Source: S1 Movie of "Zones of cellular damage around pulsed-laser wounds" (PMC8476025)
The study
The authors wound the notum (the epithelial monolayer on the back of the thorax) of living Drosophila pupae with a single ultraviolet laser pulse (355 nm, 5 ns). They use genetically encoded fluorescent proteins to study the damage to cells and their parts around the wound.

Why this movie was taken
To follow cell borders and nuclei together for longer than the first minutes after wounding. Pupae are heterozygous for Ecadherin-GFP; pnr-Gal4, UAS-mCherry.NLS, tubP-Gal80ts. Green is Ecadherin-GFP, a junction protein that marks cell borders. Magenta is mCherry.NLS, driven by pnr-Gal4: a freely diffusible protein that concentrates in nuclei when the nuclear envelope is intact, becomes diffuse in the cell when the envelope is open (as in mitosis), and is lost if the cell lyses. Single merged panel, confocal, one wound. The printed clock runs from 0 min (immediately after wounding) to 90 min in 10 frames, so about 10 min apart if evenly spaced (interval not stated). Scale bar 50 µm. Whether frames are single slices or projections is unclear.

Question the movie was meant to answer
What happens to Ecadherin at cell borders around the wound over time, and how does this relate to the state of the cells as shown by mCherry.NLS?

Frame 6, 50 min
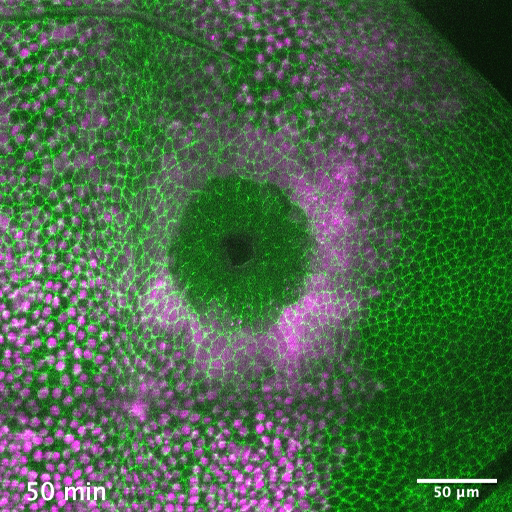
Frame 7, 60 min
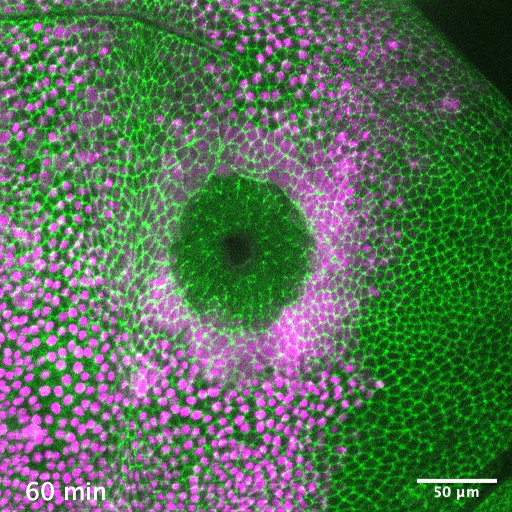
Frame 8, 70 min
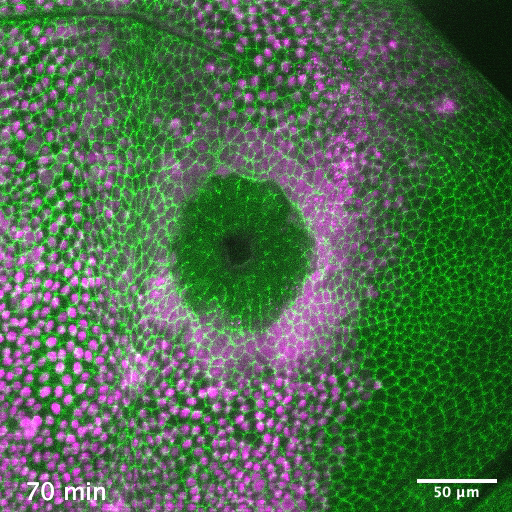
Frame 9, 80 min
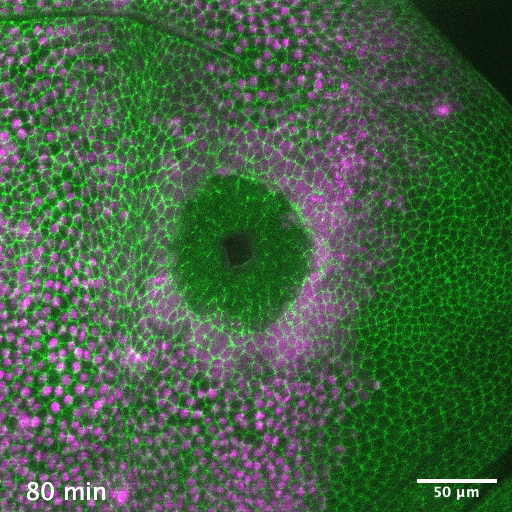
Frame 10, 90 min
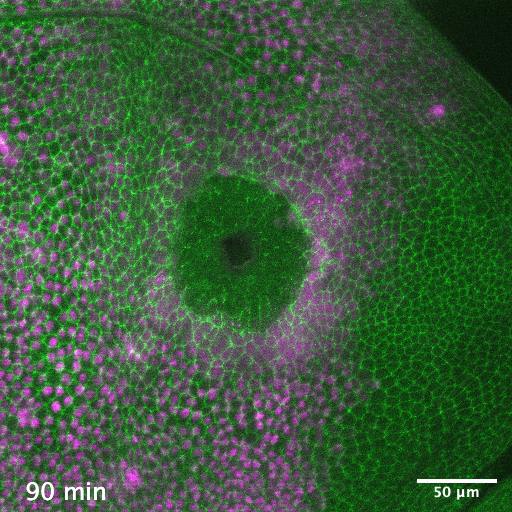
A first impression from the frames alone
Surviving ring cells lose shared borders and become two to four times larger without losing mCherry. Seen: by 50 min a faint border in the lower ring is gone and several upper midline-side margin cells have become one large outline. By 80 min the notes measured outlines of about 180 and 210 µm², against about 50 µm² for a typical ring cell. Distant cells keep their size. Established: cells near wounds in this tissue can fuse (PMC13597085). Inference: these are syncytia. They arise in the zone where mCherry is dispersed, so the same membrane injury that spares junctions might predispose cells to fuse. Selective Ecadherin loss without fusion, or a section missing the junctions, remains possible.

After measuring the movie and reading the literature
A few surviving wound-side cells appear to merge
In one laser wound in fly skin, at least two pairs of surviving cells near the wound lose the border between them for good, most likely by the cell fusion that the same laboratory has already described in detail.

The claim is that surviving cells beside a laser wound merge. The decisive tests, cytoplasmic mixing, a second membrane marker, a z-stack and nuclei per outline, cannot be run on this movie. What can be tested is whether borders disappear and stay away.

They do, in two verified pairs, both in the lower ring of one wound. In the first, about 59 µm from the centre, two cells have a normal border at 20 min, a trace at 30 min and none from 40 to 90 min. Border ridge height falls from 0.65 to 0.06-0.17, while a border next to it stays at 0.38-0.88. The joint outline is 130-157 µm², about three times the ring median, and its mCherry fades only as the ring does. In the second pair the ridge falls from 0.54 to 0.11 at 30 min and stays low. The loss is earlier than the first reader said.

An automatic search of tracked neighbours found persistent loss in 15 of 130 pairs at 45-60 µm, 6 of 208 at 60-75 µm and 2 of 713 further out; run backwards it gave 0, 0 and 2. Border loss is therefore local to the wound, but this count is not a count of fusions: many inner cases lie on the dying margin, and two outer ones sit at a cell that looks mitotic.

Several results go against the wider claim. The upper-right outline does not meet the loss criterion, and the upper-left one has unstable segmentation and opens to lysed cells. Merge counts by overlap were significant in three of six frame pairs only, and the ring median barely changes. The stated 180 and 210 µm² cells were not reproduced. Some large outlines are transient.

Fusion is the best explanation for the two pairs because, in the same tissue, GFP mixing preceded every border breakdown followed, with Ecadherin-GFP lost alongside p120ctn (PMC13597085). That is outside evidence; here the mechanism is inferred. Whether membrane injury predisposes cells to fuse is untested, as damage and distance coincide. The nearest paper already suggests membrane damage as a trigger and cites a preprint, not opened, whose title states it.

The source paper, in the passages and figures examined, explains border loss by dying cells, debris removal and margin endocytosis; S2 Fig shows this wound and marks dying cells only (also Figs 2-4, S1). The movie is an unremarked example of a known process, and nothing new can be established from it.

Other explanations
1. Selective junction loss without membrane fusion: not excluded by this movie, about 10% for the verified pairs. Against: GFP mixing precedes border loss in the same tissue.
2. Focus change hiding a border: about 5%. For: frame 2 is blurred. Against: in pair 1 nearby borders stay strong and the lost one does not return in six frames.
3. Mitotic rounding: about 5% for the verified pairs, and a real cause of other large outlines. The cell at (219,148) is 104 µm² in frame 4 and 52 in frame 5; its site yields 2 of the 6 automatic candidates at 60-75 µm. A pair at (277,176) looks joined in frame 5 and separate in frame 6, though its ridge measure is noisy (0.24, 0.28, 0.23, 0.62 in frames 5-8).
4. Dying cells losing Ecadherin at the margin (the source paper's explanation): probably accounts for many of the 15 automatic candidates at 45-60 µm and part of the upper-left outline. Against it for pair 1: mCherry retained.
5. Segmentation or tracking error: explains part of the overlap-merge count, since reversed-time and far controls also give merges.

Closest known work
PMC13597085 (passages opened), same laboratory, nearest: wound-induced syncytia in the pupal notum. Same tissue, laser wound, and border breakdown of p120ctn and Ecad-GFP in surviving cells within about 1 h, 30-50 µm from the centre. It adds GFP mixing, nuclei, z data, Atg1 and faster closure. Differs: pairs here lie at 59 and 71 µm (the paper reports fusion as common within 70 µm and observed to 80 µm), and mCherry dispersal per fusing cell was not found in the passages read. It already suggests plasma membrane damage as a trigger and cites a preprint titled 'Cell fusion after wounding requires plasma membrane damage and endocytosis' (not opened; not found in searches 13 and 19).
PMC10943363 (passages opened), same laboratory: nuclei within 100 µm reach about 8C; restates fusion into syncytia.
PMC7860123 (abstract only): fusion and endoreplication in adult fly epithelium.
PMC11449448 (searched for fusion terms, no match): pupal wing wounds.
Left as new: nothing that this movie can establish.

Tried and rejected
Area distributions by distance: medians flat, only the tail rises late. Overlap merges with reversed and far controls: significant in 3 of 6 frame pairs. Flank-ratio profile: too noisy, replaced by ridge height, which was checked on intact neighbouring borders. One of those neighbour borders dipped to 0.14 in frame 3 and recovered, so single-frame values are unreliable and persistence was required. Counting nuclei per outline and reading mixing from mCherry: rejected, mCherry is diffuse without contrast between partners.

